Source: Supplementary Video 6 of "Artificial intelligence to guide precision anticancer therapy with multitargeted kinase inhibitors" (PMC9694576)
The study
The authors use a graph neural network, CancerOmicsNet, to predict which kinase inhibitors act on which cancer cell lines, then test selected predictions by filming cultured breast, pancreatic and prostate cancer cells with and without drug and counting their nuclei over time.

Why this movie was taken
It is the vehicle (DMSO, no drug) control for DU 145 human prostate cancer cells, the reference for companion movies of the same line given AZD6482 or XMD8-92 at 10 µM. Cells were transduced with Incucyte Nuclight Red lentivirus and selected with puromycin, so nuclei are red; the grey background is a transmitted-light view of the cells (it looks like phase contrast; the paper does not say). Cells were seeded at 5000 per well in 384-well plates the day before. One panel, IncuCyte S3, 10x objective. The printed clock runs from 0d 0h 0m to 3d 0h 0m; 38 frames, so about 2 h apart (inferred, not stated). Scale bar 400 µm; field 1.75 x 1.29 mm.

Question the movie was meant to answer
How do the number and appearance of DU 145 cells change, if at all, over three days in vehicle alone?

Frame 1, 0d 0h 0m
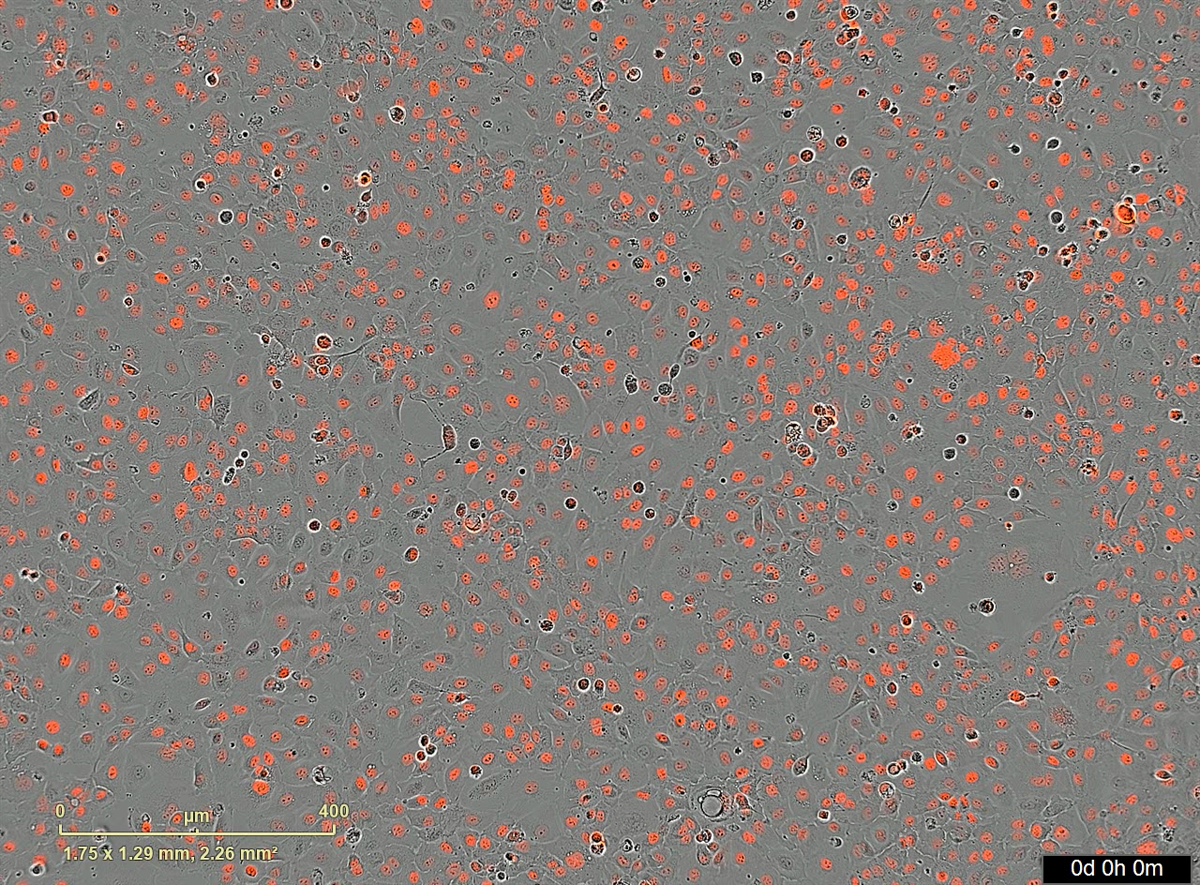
DU 145 is an androgen-independent epithelial line derived from a brain metastasis of prostate cancer, known to lack functional RB and p53. Its cells attach, spread and divide on plastic, driven by growth-factor kinase signalling. The companion drugs target this signalling, AZD6482 at PI3Kβ and XMD8-92 at ERK5; here only DMSO is present, so the movie should show how proliferation, crowding and spontaneous death balance without a drug. The Nuclight protein accumulates in nuclei, making each one countable.

The population has already attached and spread into a nearly continuous sheet of flat, polygonal or spindly cells, with only modest cell-poor patches, so growth may soon be limited by space. Most nuclei are oval, with dark spots where nucleoli exclude the label, as expected in interphase. Their brightness varies widely, probably because lentiviral insertion and expression differ between cells. A few giant cells carry clustered or multilobed nuclei, one intensely labelled and another pale within a very broad, flat cytoplasm, suggesting failed cytokinesis or fusion in a genomically unstable line. Scattered rounded, refractile cells could be mitotic, poorly attached or dying; the dark, granular, unlabelled ones are more likely dead, but one frame cannot settle each case.

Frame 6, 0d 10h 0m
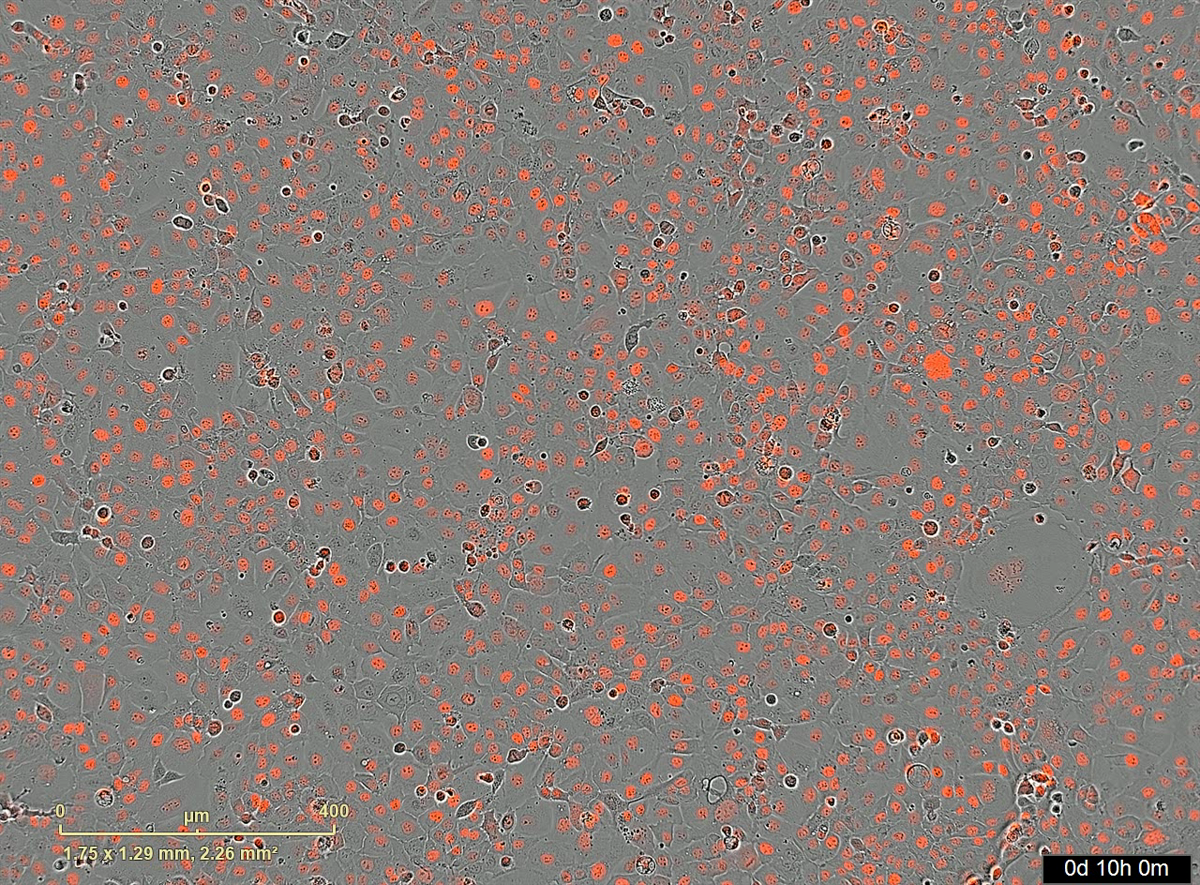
The DU 145 population is dividing, viable and motile, as expected without inhibitor. Labelled nuclei rise from about 1400 to about 1740 in the field, a gain of roughly a quarter in ten hours, most of it after 6h. Division is the likely source, since migration would have to bring in several hundred cells, and the overall pace fits a doubling time of a little over 30 h. The slow first hours may be recovery from plating.

The pale giant draws in its margin, from about 250 µm long at 2–4h to about 180 µm across at 10h, and neighbours move up to its now rounded border. It and the intensely labelled giant both keep their nuclear clusters, so these are lasting multinucleate states rather than brief mitotic figures. The strongly labelled rounded body near the field's edge stays compact for hours, then loosens into a flatter group of nuclei, suggesting respreading of a multinucleate cell or cell clump.

Rounded cells persist, and some swell with vacuoles, probably degenerating. Without visible collapse of the sheet, this looks like background loss.

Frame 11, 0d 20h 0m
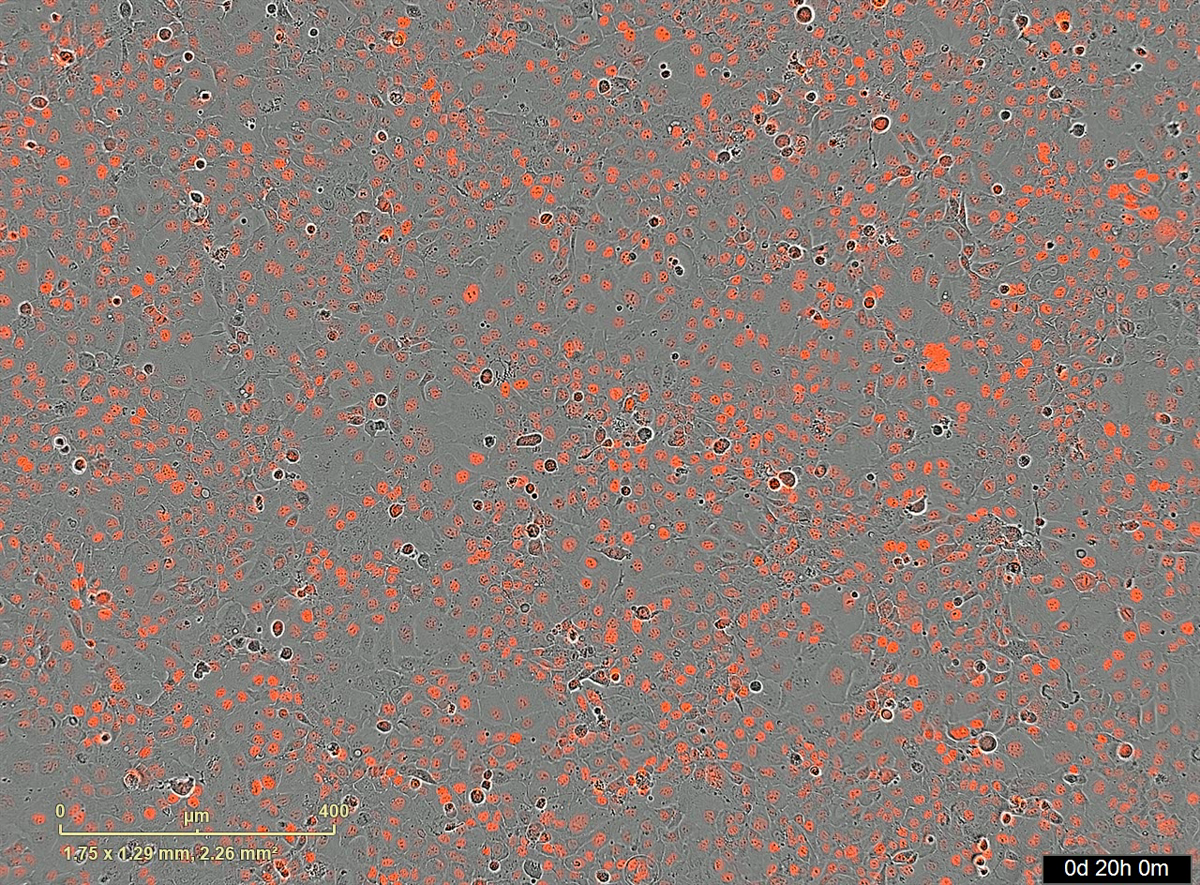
The DU 145 sheet keeps dividing while one of its largest members abruptly contracts. Nuclei reach about 2100, half as many again as at the start, and at 20h a rounding cell near the pale giant shows Nuclight spread through its cytoplasm around a plate-like bar, as expected once the nuclear envelope breaks down in mitosis.

The pale multinucleate giant stays flat until about 16h, although its margin has already drawn in to roughly 140 µm. By 18h it has pulled into a small, dark, spiky body still held by drawn-out attachment points, its dim nuclear label intact inside. By 20h it is a granular, irregular cell with trailing threads, and the label lies in separate dim, speckled patches instead of one cluster. Actomyosin pulling against failing adhesions would explain so fast a contraction; an attempted mitosis could also have triggered it and redistributed the nuclei. Death is possible, but the persisting nuclear label argues against complete break-up. Neighbours already occupy part of the vacated area.

The intensely labelled giant survives, its nuclear cluster more deeply lobed, and the group near the field's edge has spread into more separate nuclei.

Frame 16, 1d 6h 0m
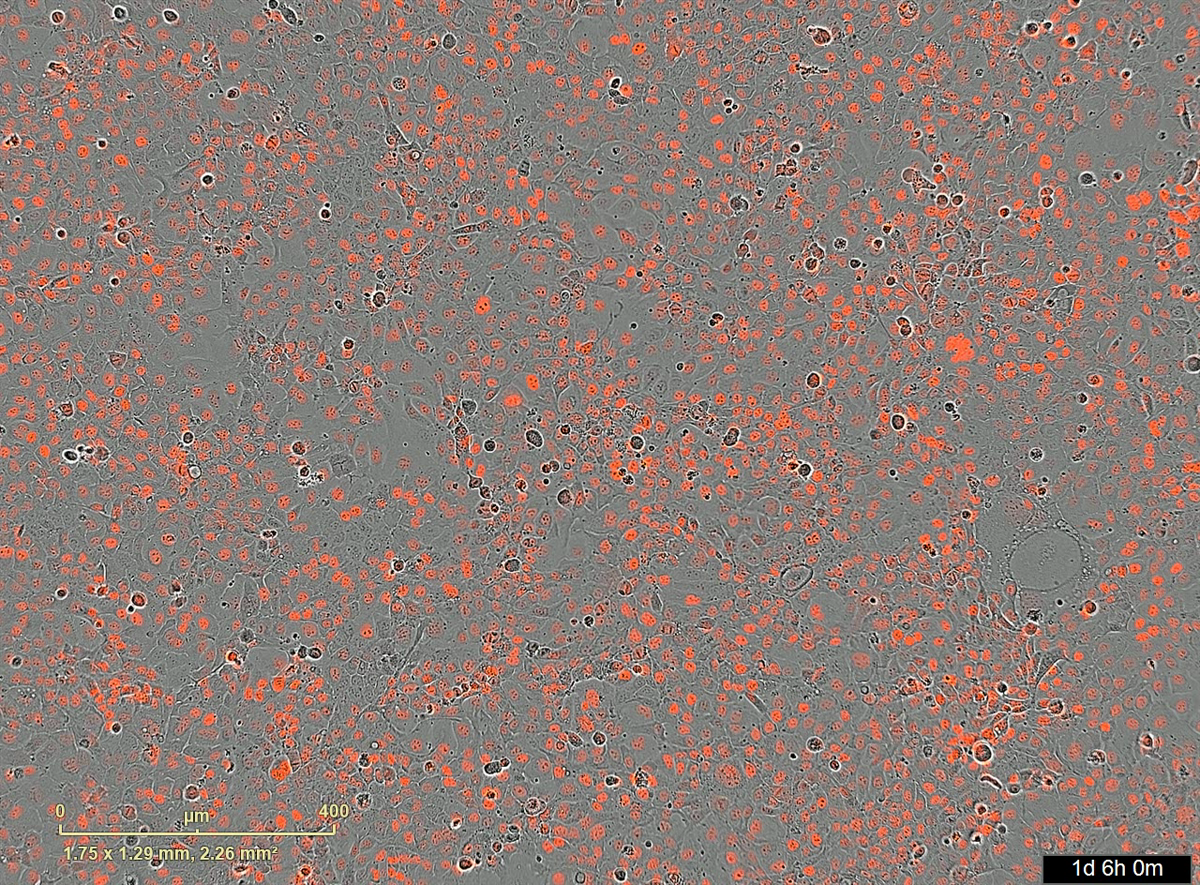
The pale giant spreads again, so its contraction was not death. Its dim, speckled nuclei, no longer one cluster, can be followed in every frame: by 22–24h they sit in two or three separate groups as the cell flattens, and by 28–30h they flank a broad, smooth patch below the intensely labelled giant. The collapse therefore redistributed the nuclei, mechanically or through a mitosis without proper cytokinesis. Whether all groups share one cytoplasm, or some now lie in separate daughter giants, cannot be told.

A vesicle-beaded border encloses the smooth patch at 26h, is indistinct at 28h and is round again at 30h. A thin giant cell with its vesicles gathered around a clear zone would fit, as would a huge vacuole; the changing border argues against a steadily growing hole.

Spindle-shaped neighbours crowd below the patch, probably pulled or displaced as the sheet rearranges. The sheet still gains nuclei, about 2330 by 30h, but only a tenth more in ten hours. A label-filled cell with a bright bar at 24h shows that mitosis continues, while scattered rounded and granular cells show ongoing turnover without widespread loss.

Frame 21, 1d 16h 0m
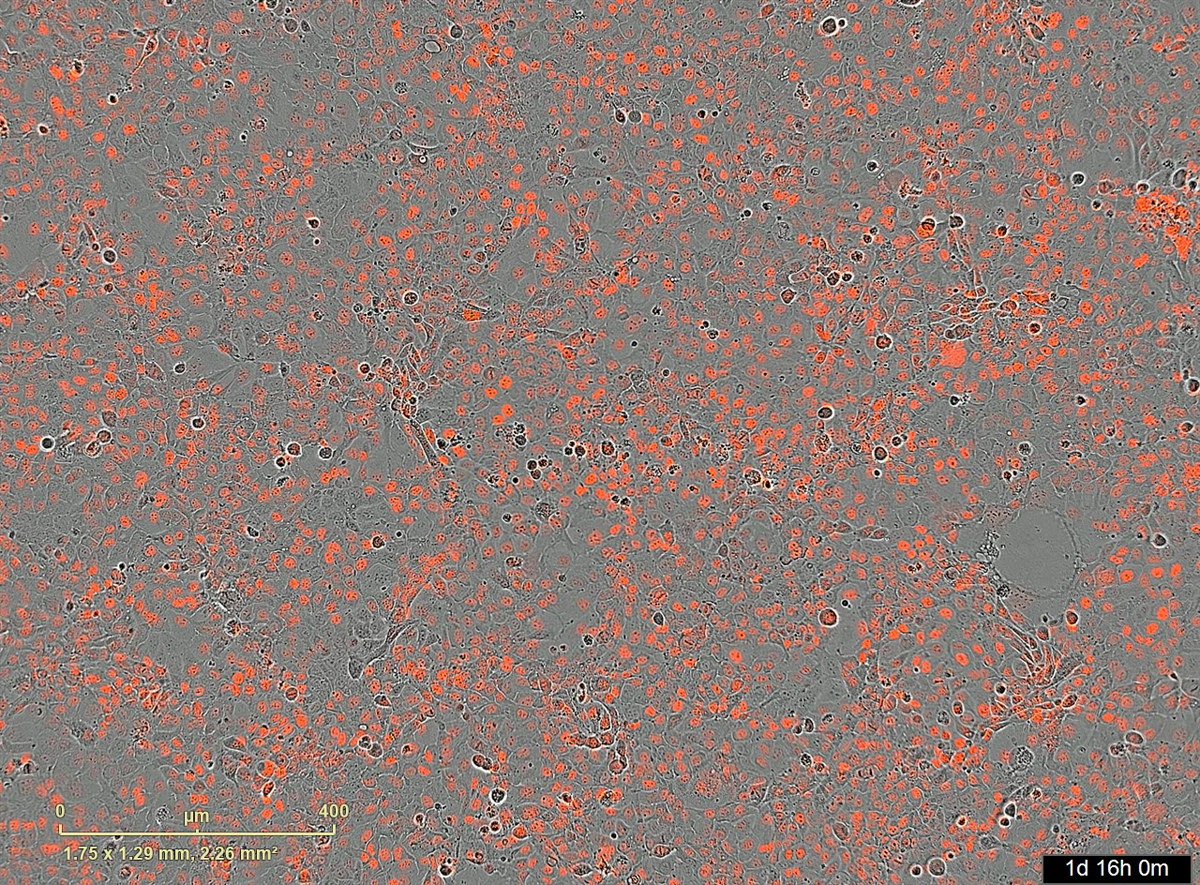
The DU 145 sheet stays dense and viable, but it gains nuclei slowly, from about 2330 to about 2500, while its cells rearrange. Near the field's edge, the strongly labelled blocky nuclei are well spaced until about 36h. By 38h they have bunched together with smaller neighbours and dark granules, and by 40h granular label lies between them, although several blocky nuclei are still recognisable. Contraction pulling the group together explains the bunching; the granules could be crowded or overlapping cells, or one member breaking up. The central giant also pales, its lobes blurring into a squarer mass, perhaps as its nuclei flatten or leak label.

The smooth patch's vesicle-beaded border turns irregular at 34h, is indistinct at 36h, and is round again at 38–40h, with vesicles now gathered on one side. Dim nuclear groups stay around it throughout. This repeated loss and return favours a huge vacuole or thin giant cell changing shape over a simple gap left by death.

Neighbours draw into aligned, spindly bundles, probably under tension or crowding, and scattered rounded cells persist without accumulating.

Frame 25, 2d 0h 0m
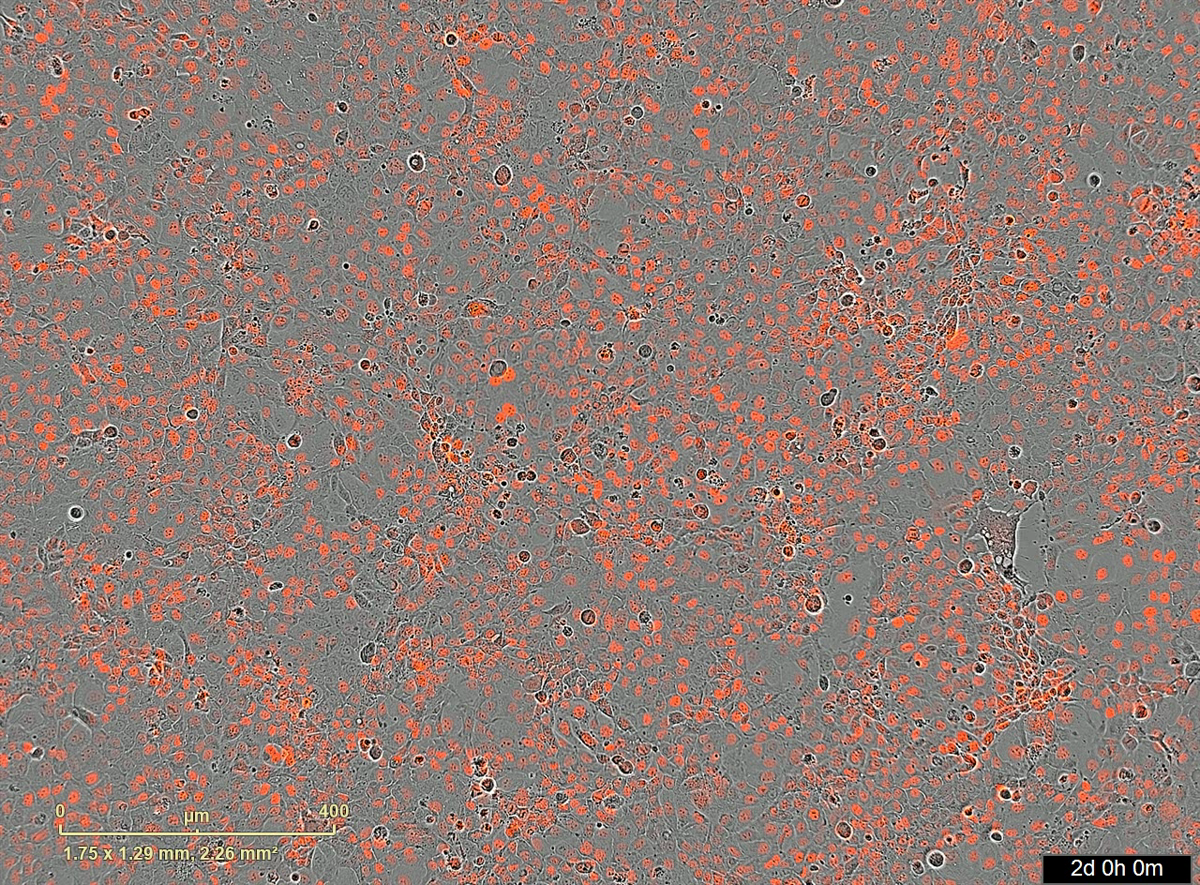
The smooth patch's thin giant cell lets go of the substrate. Its clear zone narrows and changes shape through 46h. By 48h the cell has pulled into a dark, vesicle-laden body with a taut concave edge and drawn-out anchor points, leaving bare substrate on one side. Actomyosin contraction overcoming weakened adhesions would explain so fast a collapse, as in the pale giant at 16–18h. The dim, speckled nuclei that flanked the zone at 46h now appear to lie within this one body, which suggests they shared a cytoplasm and that this is the pale giant itself. Whether it now dies or respreads is open.

In the bunched edge group, a large cell appears to enter mitosis. By 42h, where the biggest bright nucleus had been, label is spread through a broad cell around a dark bar, and this pattern holds through 48h as the cell rounds to nearly 50 µm. Nuclear-envelope breakdown with chromosomes held at a plate would explain it, and six hours suggests arrest.

The intensely labelled giant's nuclear cluster shrinks to a compact wedge after 44h as small, bright-edged neighbours crowd around it, perhaps compressing it. Similar crowded ridges beside thinner areas suggest that the dense DU 145 sheet is bunching under tension. Nuclei still creep up to about 2660.

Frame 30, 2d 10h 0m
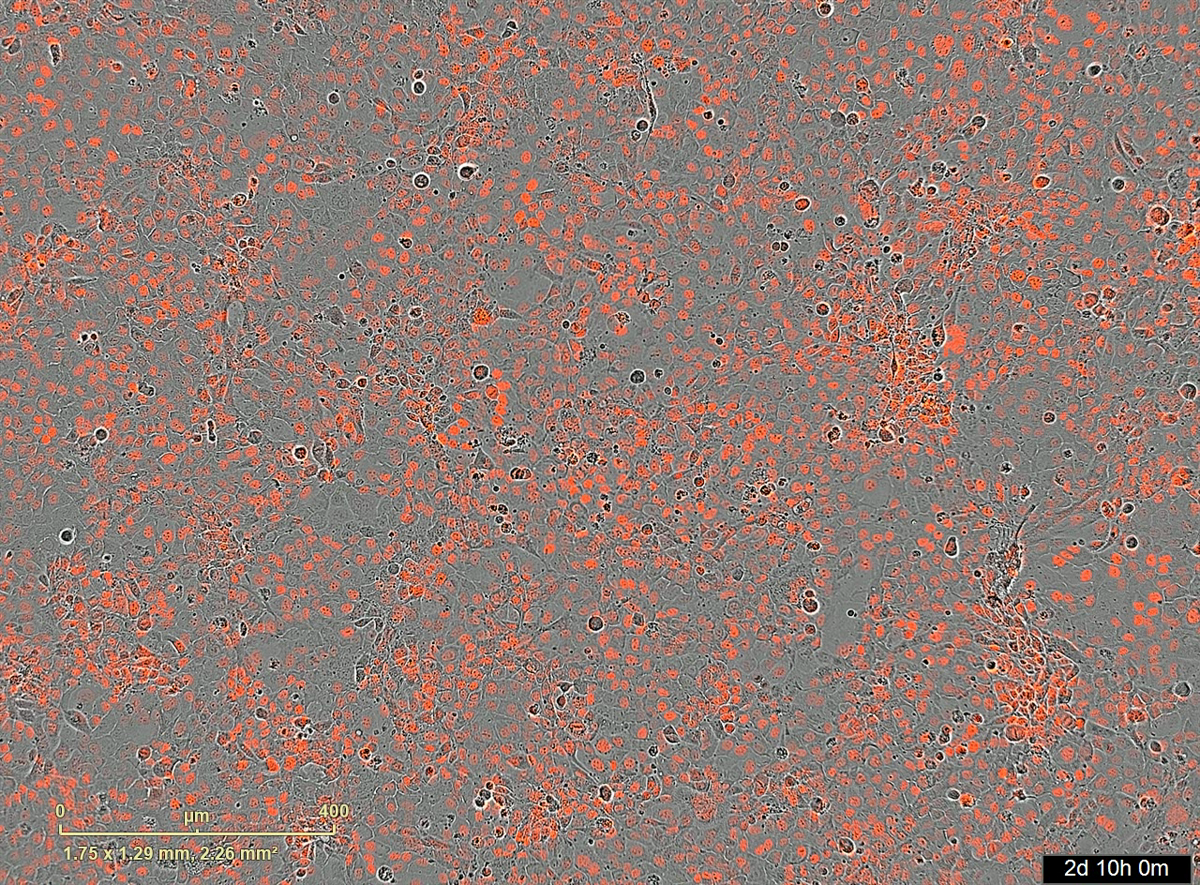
The thin giant cell answers the open question: it lives and spreads again. By 50h it has rounded into a compact body about 50 µm across, holding vacuoles and speckled label. By 52h it is flattening, and by 56h it forms a smooth sheet well over 100 µm wide, its nuclear label now in very faint, diffuse patches, before collapsing by 58h into a narrow, vesicle-laden strip with drawn-out tails. Actomyosin contraction alternating with readhesion would explain this; rounding could also be an attempted mitosis that slips back without division, but no chromosomes or daughters are resolved. It repeats the pale giant's contraction and respreading after 16h.

The large edge cell keeps its label spread through the cytoplasm around dark, bar-like structures through about 54h, then rounds to about 30 µm by 58h. Some 14–16 h in this state without daughters points to prolonged mitotic arrest.

The intensely labelled giant's nuclear cluster is smallest at about 50h, then broadens and looks more lobed by 58h, so it was compressed rather than dying. Beside it, neighbours bunch into a tighter ridge, probably through contraction and crowding. The wider DU 145 sheet gains only a few per cent more nuclei, to about 2770, although overlap in the ridges hides some.

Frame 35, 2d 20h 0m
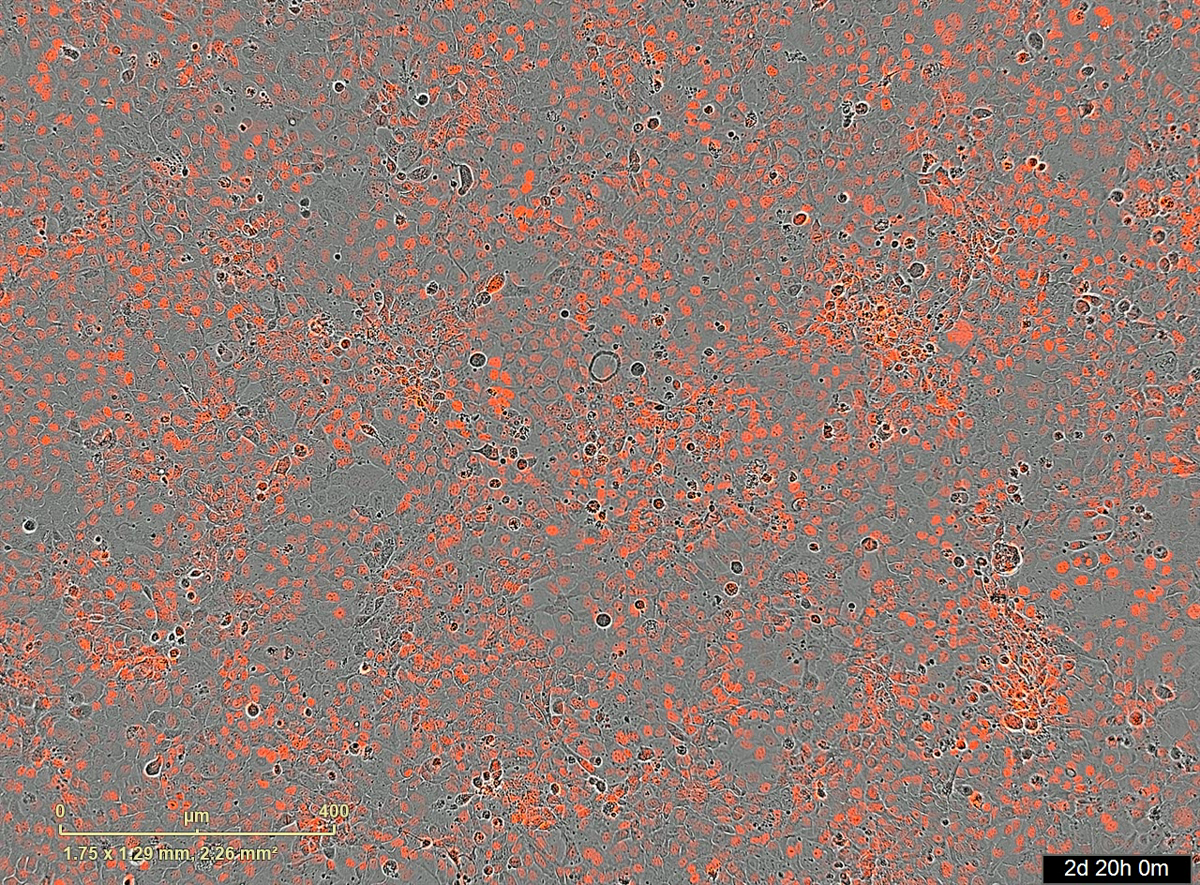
The thin giant cell has stopped cycling back to a spread state. By 60h it retracts from a tailed strip into a vesicle-packed body, rounds further by 62h, and is still nearly 50 µm across and rounded at 68h, perched on the tip of the crowded ridge. Its previous rounding was reversing within about two hours, so this longer one suggests lasting adhesion loss, probably from damage, or a prolonged mitotic arrest. No chromosomes, daughters or break-up are resolved, so its fate remains open.

The arrested edge cell flattens by 60–62h without visible daughters, its label now in many separate granules. That is what slippage out of mitosis into a cell with many micronuclei would give, and it would be one way this line makes giant cells; nuclear fragmentation during death is the alternative.

The ridge beside the intensely labelled giant loosens into a broader cluster, while the giant's nuclear mass persists. The lower ridge stays tightly packed, with large rounded cells at its base. Near the middle of the sheet, a clear, thin-walled ring about 40 µm wide appears faintly by 64h and sharpens, perhaps a swollen vacuole or fluid-filled blister.

Elsewhere nuclei hold at about 2800, a gain of only about one per cent, while total labelled area still grows about five per cent, so growth has nearly but perhaps not wholly stopped.

